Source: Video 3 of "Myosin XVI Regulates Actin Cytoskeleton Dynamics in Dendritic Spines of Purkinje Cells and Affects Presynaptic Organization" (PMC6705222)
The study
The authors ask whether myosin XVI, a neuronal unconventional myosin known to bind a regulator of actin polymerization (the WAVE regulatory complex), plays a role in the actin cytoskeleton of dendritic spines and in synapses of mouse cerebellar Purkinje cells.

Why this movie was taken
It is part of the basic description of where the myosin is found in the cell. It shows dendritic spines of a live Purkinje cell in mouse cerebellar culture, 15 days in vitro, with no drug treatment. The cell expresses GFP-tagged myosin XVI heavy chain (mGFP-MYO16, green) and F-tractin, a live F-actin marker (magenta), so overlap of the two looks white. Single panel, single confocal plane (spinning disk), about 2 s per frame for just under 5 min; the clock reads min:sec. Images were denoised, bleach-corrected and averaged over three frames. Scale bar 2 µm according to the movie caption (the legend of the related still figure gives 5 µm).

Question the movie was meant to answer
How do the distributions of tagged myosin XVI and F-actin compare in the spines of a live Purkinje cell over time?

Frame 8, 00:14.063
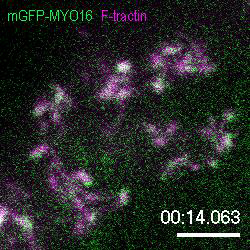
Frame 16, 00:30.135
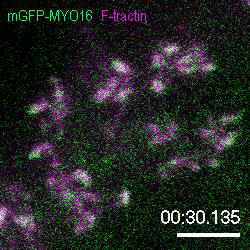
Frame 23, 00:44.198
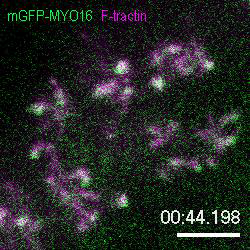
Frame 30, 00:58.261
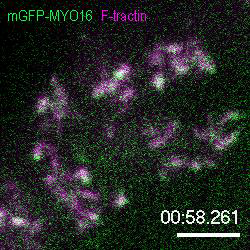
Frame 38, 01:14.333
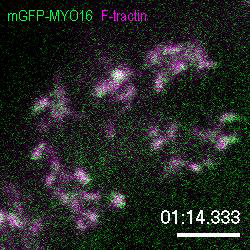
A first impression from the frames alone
Myosin-poor F-actin is mostly strand-like, while myosin-rich F-actin is mostly compact. Seen in frames: much of the F-tractin signal with little myosin lies in thin or linear structures: tails, arms, links between groups and the central band. Compact heads usually carry both. The curved strand under the top-centre head illustrates this: its tail stays F-actin-rich while its upper part regains myosin as it rounds up. The notes report such cases one by one but do not propose a rule. Inference: myosin XVI may partition by actin architecture or membrane geometry, favouring branched head actin over neck-like or bundled actin. This could explain why total F-actin does not predict myosin. Exceptions exist, including the thin process with myosin at its end and the long, mixed spine below the right cluster.

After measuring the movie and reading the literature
Myosin share follows actin brightness, not strand shape
In this one nerve-cell movie, thin actin strands look poor in myosin XVI mainly because they are dim, and the overall link to strand shape disappears when strands and compact spots of equal actin brightness are compared.

Tests that cannot be run here come first: no volume marker, Arp2/3 or bundler label is in this cell, and no second doubly labelled movie exists. Everything below is one cell in one plane.

The reader proposed that F-actin poor in myosin XVI is strand-like and F-actin rich in it compact, perhaps because the myosin prefers branched head actin.

The places named are truly magenta. Four carry 0.67 to 0.87 of the myosin expected for their F-tractin brightness; the fifth, the central band, is too dim and hazy to rely on. But 37% of all pixels of comparable brightness are at or below 0.87, so these examples do not make a rule.

I measured shape on F-tractin ridges in frames sharing no raw data with those used for intensity. Unmatched, compact points have a 1.12-fold higher myosin ratio; brightness alone predicts 1.14. Matched for brightness, the ratio is 0.96 [0.91-1.02], and all 10 of 10 brightness bins lie between 0.93 and 1.01. Matching a local-sharpness proxy for focus too gives 0.96 [0.92-1.01]. Simulated strand losses of up to 10% and 20% give 1.13 and 1.19 against 1.04 for none, so such effects would have shown. The reader's own refutation condition is met for the field as a whole.

It is not uniform. Of 9 regions, 2 favour the reader after matching (1.24 at the left spot and link, 1.14 at the mid-right V), 5 lie within 5% of equality, and 2 go the other way (0.92, 0.80). These have no intervals, so local strand effects are not excluded. Local departures from the brightness trend do persist, with autocorrelation 0.70 after 3 frames and 0.31 after 60. Ridge ends are slightly richer than inner ridges, weakly and depending on registration.

What is seen is that the myosin share rises with F-actin brightness, 0.53 to 0.75. The cause is untested. Blurring green largely removes it, which fits colour-dependent optics and haze or a truly more focal myosin.

In the companion movies each protein favours compact points relative to volume, MYO16 1.27 and F-tractin 1.17. The difference leans toward the reader, but cells differ and shape comes from the measured channel.

The source paper reports only co-localisation; its branched-actin model rests on FRAP and inhibitors. Branched actin in heads is known from hippocampal spines (PMC5107894). The architecture idea remains untested at nanoscale and is unsupported here.

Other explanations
1. Actin-architecture partition (the reader's idea): predicts matched compact/strand above 1; found 0.96, below the null simulation of 1.03-1.04. Two of 9 regions agree with it. As a general rule about 0.05. Blob or strand at this resolution is a poor proxy for filament architecture, so a nanoscale effect is not excluded. A volume marker in the same cell and Arp2/3 or bundler labels are needed and do not exist here.
2. Position along the process (tip-rich): ridge ends exceed inner ridge in 5 of 5 brightness bins (0.55 vs 0.48 up to 0.77 vs 0.73), partial correlation 0.10 [0.03, 0.18] with registration but 0.08 [-0.01, 0.17] without; weak. Distance from field centre differs in sign between groups. About 0.15.
3. Group or depth differences: lower-left 0.55 against 0.68-0.71 in three other groups. Likely contributes; group, depth and haze are not separable in one plane.
4. Channel PSF or out-of-focus haze: blurring green from sigma 1.5 to 3 px shrinks the brightness dependence from 0.56-0.75 to 0.60-0.63. About 0.5 as main cause of that dependence; a truly more focal myosin would look the same.
5. Channel offset: result unchanged with or without correction.

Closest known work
Nearest opened: PMC6705222 (source, passages and figures): same movie; co-localisation in spines and a branched-actin model from FRAP and inhibitors; no partition by shape. PMC7464383 (opened, passages; Myo16 review): repeats localisation to F-actin-rich spine structures. PMC5107894 (opened, passages): hippocampal spines, branched actin dominates heads, longitudinal and branched filaments plus periodic rings in necks; no myosin XVI in the passages read. PMC8185649 (title/abstract opening only): WAVE complex at saddle membrane curvature; a lead, untested. Three searches on myosin XVI showed no paper mapping it by actin architecture. Nothing is left as new once the shape rule fails, apart from unexplained persistent local differences in one movie.

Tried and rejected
Same-frame shape and intensity couples noise: F-tractin shape partial -0.07, combined-channel shape +0.16; replaced by independent frames. With those, combined shape gives 1.04 [0.99-1.12], no more than its null simulation (1.05). Shape taken from the myosin image gives 1.115 [1.06-1.17], the result most in the reader's favour, but circular. Local width, distance to ridge end and distance from centre tested as other axes. Frame-by-frame tracking of the top-centre tail locked onto the bright arm at its upper edge (0.9-1.4 of expected; head 1.2-1.9): the head is richer than the arm, but the thin tail was not measured over time and the claim that the strand regains myosin as it rounds up was not tested separately.

